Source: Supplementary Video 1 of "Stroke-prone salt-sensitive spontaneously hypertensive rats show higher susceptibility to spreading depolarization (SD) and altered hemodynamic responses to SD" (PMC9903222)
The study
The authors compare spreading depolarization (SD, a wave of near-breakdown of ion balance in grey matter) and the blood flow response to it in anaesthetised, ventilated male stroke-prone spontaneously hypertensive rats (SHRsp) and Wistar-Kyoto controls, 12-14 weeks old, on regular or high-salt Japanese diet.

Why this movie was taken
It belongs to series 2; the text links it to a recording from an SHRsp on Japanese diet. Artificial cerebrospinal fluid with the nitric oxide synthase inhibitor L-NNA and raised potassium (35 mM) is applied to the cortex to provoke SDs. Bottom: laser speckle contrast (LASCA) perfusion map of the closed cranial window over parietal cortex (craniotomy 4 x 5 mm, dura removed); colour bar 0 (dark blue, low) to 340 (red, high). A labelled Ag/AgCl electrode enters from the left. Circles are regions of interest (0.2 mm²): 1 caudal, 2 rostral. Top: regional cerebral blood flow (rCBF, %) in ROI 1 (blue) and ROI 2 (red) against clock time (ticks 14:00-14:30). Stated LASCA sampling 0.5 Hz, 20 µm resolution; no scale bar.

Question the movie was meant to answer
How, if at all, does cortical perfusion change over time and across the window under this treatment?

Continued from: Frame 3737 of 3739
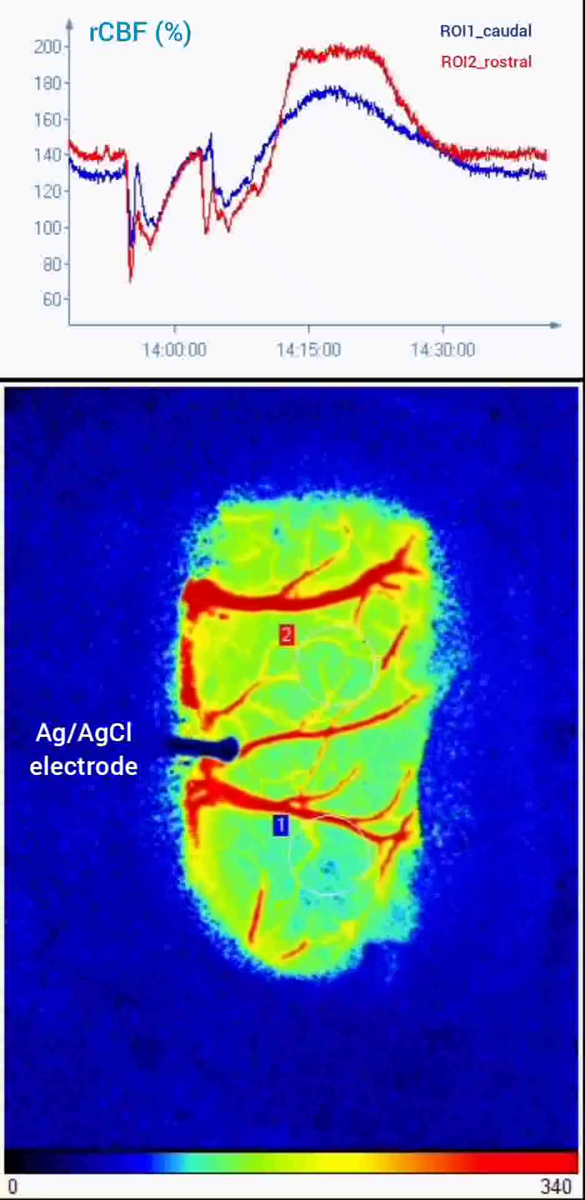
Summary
Cortical flow depends on arteriolar tone, which neurons, astrocytes and endothelium set jointly. Here nitric oxide synthase is inhibited and potassium is high, so depolarization can constrict vessels instead of dilating them. From 13:48 flow settled near 140% rostrally and 129% caudally. Near 13:55 the central cortex constricted abruptly and low flow spread outward at roughly 2-3 mm/min; the regions reached about 70% and 90%, half and two thirds of their plateau. Tissue reperfused briefly from the flanks, lost flow again, then recovered to about 143% by 14:03, less completely in a central band. A second, shallower constriction took the rostral region to 97% and struck caudal electrode-side tissue, but reached the caudal region, then at 150%, only about a minute after the rostral fall; the regions sagged to about 100% and 112% near 14:06. A third, limited constriction travelled along the electrode side from 14:08 to 14:10. Arterioles then dilated well past their earlier tone: rostral flow held near 195% from about 14:14 to 14:22, caudal flow peaked near 176% around 14:18, and tissue between the middle and caudal vessels peaked last, near 14:28. From about 14:33 to the end near 14:41 both regions stayed close to their starting levels. The authors' caption attributes spreading ischaemia in this preparation to recurring spreading depolarizations; no DC trace is shown.

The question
The movie answers the descriptive question clearly: perfusion changes strongly and unevenly. Frames 465-521 show the first constriction spreading from the centre, frame 601 the failed rebound, frames 1121-1241 the second constriction reaching different territories at different times, frames 1387-1513 the third on the electrode side, frames 1793-2745 the long hyperaemia, and frames 3297-3737 the stable return. The central band swings furthest both ways. It answers the cause only partly. The outward spread and speed fit spreading depolarization with inverse coupling, but no electrical or blood pressure record is shown. In the companion movie a single evoked depolarization in naive cortex of the same strain and diet sweeps through as strong hyperaemia, so strain and diet alone need not invert the response. In other work, nitric oxide depletion with raised potassium gives spreading ischaemia in rats (PMC11772491). One animal per condition cannot separate the roles of L-NNA and potassium or measure any strain effect.

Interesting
First, the tissue constricted hardest by the first wave later overshot most: across the window, depth of the first loss and later peak flow correlate strongly (r about -0.8), and the peak comes last between the middle and caudal vessels (frames 521, 1793 and 2745). Adenosine, prostanoids or impaired autoregulation could sustain it despite presumed nitric oxide synthase blockade, or both could reflect where the solution acts most. The pattern is clear; the cause is uncertain. Adenosine receptor or cyclooxygenase blockers, with blood pressure recording, would test this.

Second, the later constrictions did not repeat the first one's path. The second began almost together in the rostral core and caudal electrode-side tissue and entered the caudal region late from the opposite flank; the third stayed on the electrode side and scarcely disturbed either region's trace (frames 1121-1241 and 1387-1513). Refractory tissue left by earlier waves may divert or limit them. I am fairly sure of the flow paths, less so of the depolarizations behind them. Electrodes in several territories, with potassium sensors, would distinguish these.

Third, reperfusion advanced from the flanks while a central band lagged (frames 601-873). The core may have stayed depolarized longer, or drug exposure or vessel supply may differ there. The pattern is fairly secure, the mechanism a guess. Voltage or potassium imaging alongside speckle, and varying where the solution is applied, could test it.

